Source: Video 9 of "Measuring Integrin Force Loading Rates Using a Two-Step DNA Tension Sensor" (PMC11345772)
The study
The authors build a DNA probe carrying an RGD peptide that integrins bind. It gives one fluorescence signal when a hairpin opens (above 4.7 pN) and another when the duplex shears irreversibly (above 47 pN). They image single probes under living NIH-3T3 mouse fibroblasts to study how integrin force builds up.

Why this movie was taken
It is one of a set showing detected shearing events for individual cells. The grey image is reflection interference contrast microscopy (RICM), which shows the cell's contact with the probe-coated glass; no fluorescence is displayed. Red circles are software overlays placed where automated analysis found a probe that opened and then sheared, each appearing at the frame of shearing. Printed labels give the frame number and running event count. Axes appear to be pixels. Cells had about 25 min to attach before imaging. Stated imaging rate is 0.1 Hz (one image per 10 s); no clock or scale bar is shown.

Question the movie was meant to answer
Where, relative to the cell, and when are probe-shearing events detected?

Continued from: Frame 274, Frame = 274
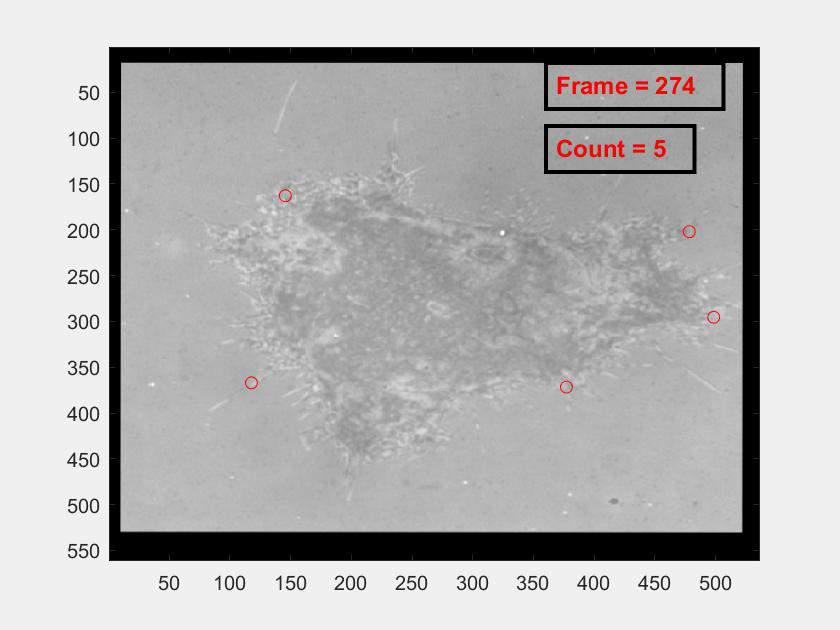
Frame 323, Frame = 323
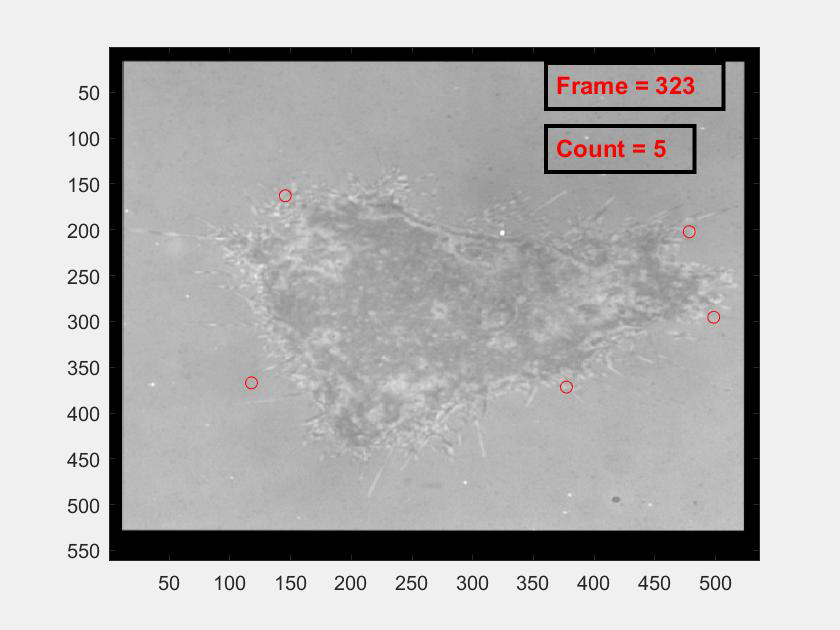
The fibroblast's integrins keep it anchored while the edge reorganises over about 8 minutes, with no new scored event: the count stays at five. Between the first-event site and the pointed corner, the margin gains a denser, ragged fringe, and the lower lobe also spreads short processes toward that side. This fits local actin-driven protrusion. On the opposite flank the edge draws inward slightly, yet late, thin straight processes reach well past its former position, so they are more likely filopodia than retraction fibres left by a withdrawing edge.

Individual contacts remain short-lived. The streak beyond the upper lobe vanishes early, the one beyond the pointed corner fades progressively, and a beaded process off the lower lobe appears midway and becomes more continuous. The process crossing the third site shortens toward the cell and is gone within about 3 minutes. A different one grows from another part of the flank several minutes later and passes beside the site, so its angle says nothing against the earlier alignment.

Renewed protrusion beside the first site without another event shows that an active margin does not by itself guarantee a detected shear.

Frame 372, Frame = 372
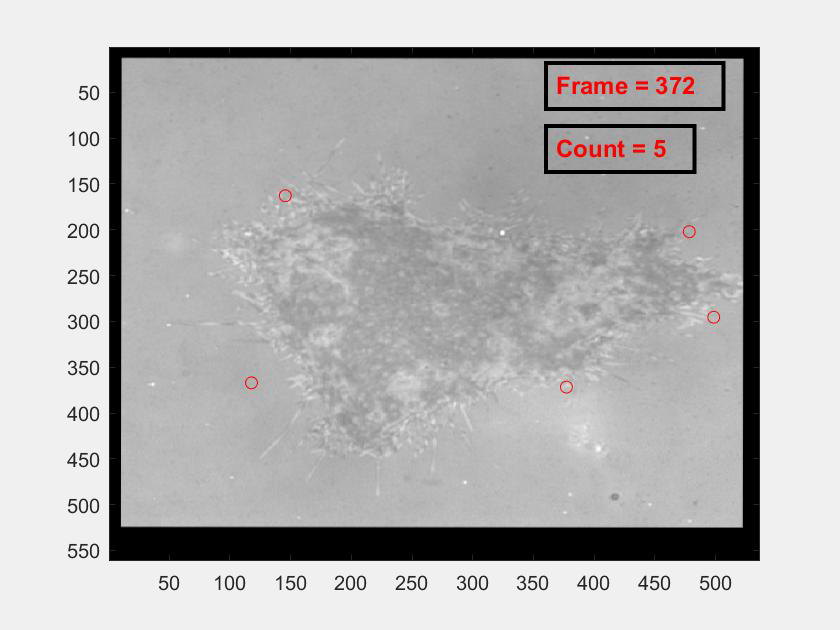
The fibroblast stays anchored while swapping its fine probes, and its integrins yield no new scored open-then-shear event over about 8 minutes. The count has held at five for roughly 17 minutes. The lower lobe's earlier straight processes shorten or vanish. Later, a thin process appears from its outer edge and persists, joined by others, consistent with renewed filopodial extension. The pointed corner pushes slightly further out, and upper-lobe processes lengthen, so protrusion continues without scored shear. At the first site, a process briefly reaches past the edge and disappears, probably retracting or lifting.

Paler areas enlarge at the lower lobe's base, suggesting that some membrane rises from the glass while most close contact persists.

Meanwhile, a diffuse patch with bright specks enters beyond the lower lobe and approaches the first site, covering about a quarter of the cell's length in 4 minutes. It shows no dark contact footprint, so it is probably a loosely attached cell or debris above the glass. The fibroblast shows no clear response.

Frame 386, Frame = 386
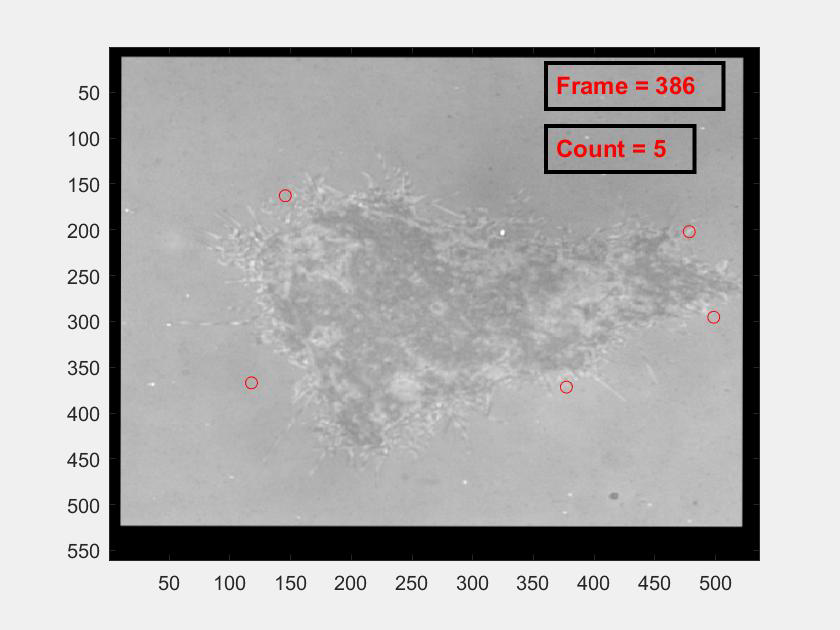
The fibroblast keeps its anchorage while its fine processes turn over, and its integrins yield no new scored event in about 2.3 minutes. The count stays at five. Between the first-event site and the pointed corner, a straight process becomes longer and clearer until about frame 381, with a second segment continuing from its end at an angle. The segment next to the cell then fades within 30 seconds, while the far segment stays behind as a separate short streak. That sequence favours the filopodium's near part lifting out of RICM range over simple retraction, and shows how an isolated streak can belong to the cell. Another straight process grows close beside the first site at the end. The lower lobe's long processes fade, while the upper corner opposite the pointed corner sprouts straight processes onto bare glass, probably filopodia built by actin assembly.

The diffuse patch dims, returns as two parts, then disappears by frame 384 without leaving a contact footprint. This supports a loosely attached cell or debris moving above the glass. The fibroblast's nearby margin holds throughout, so the visit produced neither visible detachment nor a scored shear.

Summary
This fibroblast grips the probe-coated glass through integrins, which talin and other adaptors link to actin. Retrograde flow and myosin pulling can then load a bound probe past 4.7 pN and, rarely, 47 pN. Over about 64 minutes at the stated rate, the cell kept broad close contact while remodelling its edge. For the first 34 minutes or so it extended, swung and withdrew thin processes, probably filopodia, and its lower margin tightened into a smooth arc (about 27 minutes), with no scored shear. That arc turned ragged and protruded over roughly the four minutes before the first event (just under 35 minutes). Four more followed at about 39, 41.5, 43 and 45 minutes. The margins did not visibly collapse, consistent with single linkages failing among many that held. For the last 19 minutes no event was scored, although protrusion continued. The cell ended more tapered, its middle upper lobe reduced and its pointed corner extended alongside the neighbouring lobe.

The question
Partly answered. Five open-then-shear events were scored, at frames 209, 237, 250, 261 and 269. Four lay at or near the margin when marked: the edge between the lower lobe and pointed corner, the pointed corner, an upper lobe, and the tip of the lobe next to the pointed corner. The third lay outside the main footprint, on a thin process whose tip had reached the site about two minutes earlier. None lay under the central body. The image was steadily aligned at each event; the jump at frame 273 is a one-image lapse, though circles stay put while the cell later reshapes. Hairpin opening is not shown, so loading rates cannot be read. Five events cannot establish a general pattern: in another cell of the set (#3) several events lie well inside the edge, and one lies on bare glass far from it, so some detections are probably false.

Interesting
1. The five shears cluster within 10 minutes, between long silent periods. This could reflect a transient rise in contractility or flow. Low confidence: numbers are small, and focus or bleaching could alter detection. Test with more cells, stationary control probes, and simultaneous myosin and actin-flow imaging.

2. A filopodium may have sheared the third probe: it grew out, reached the site, and the shear followed. In another cell (#6), the first of three events also lies on a thin process. Low to moderate confidence, since whole filopodia pulled only 3-5 pN on beads in HeLa cells (PMC6689027), and shearing thresholds depend on how long force lasts (PMC5109487). Some isolated streaks are distal parts of arched filopodia: one process could be followed to the lower lobe, and near the end another lost its near part while its far part remained. Moderate to high confidence for those, low for the original streak. Test with a membrane label and three-dimensional imaging alongside RICM, asking whether touchdown opens probes.

3. The smooth arcs between corners, along the lower margin and between the upper lobes, gave way to ragged or straighter edges as the cell tapered. Tension may have shifted between anchored corners, perhaps an early step in polarisation. Low to moderate confidence, since tension is inferred from shape. Test by imaging myosin and paxillin, cutting the edge with a laser, or inhibiting myosin.

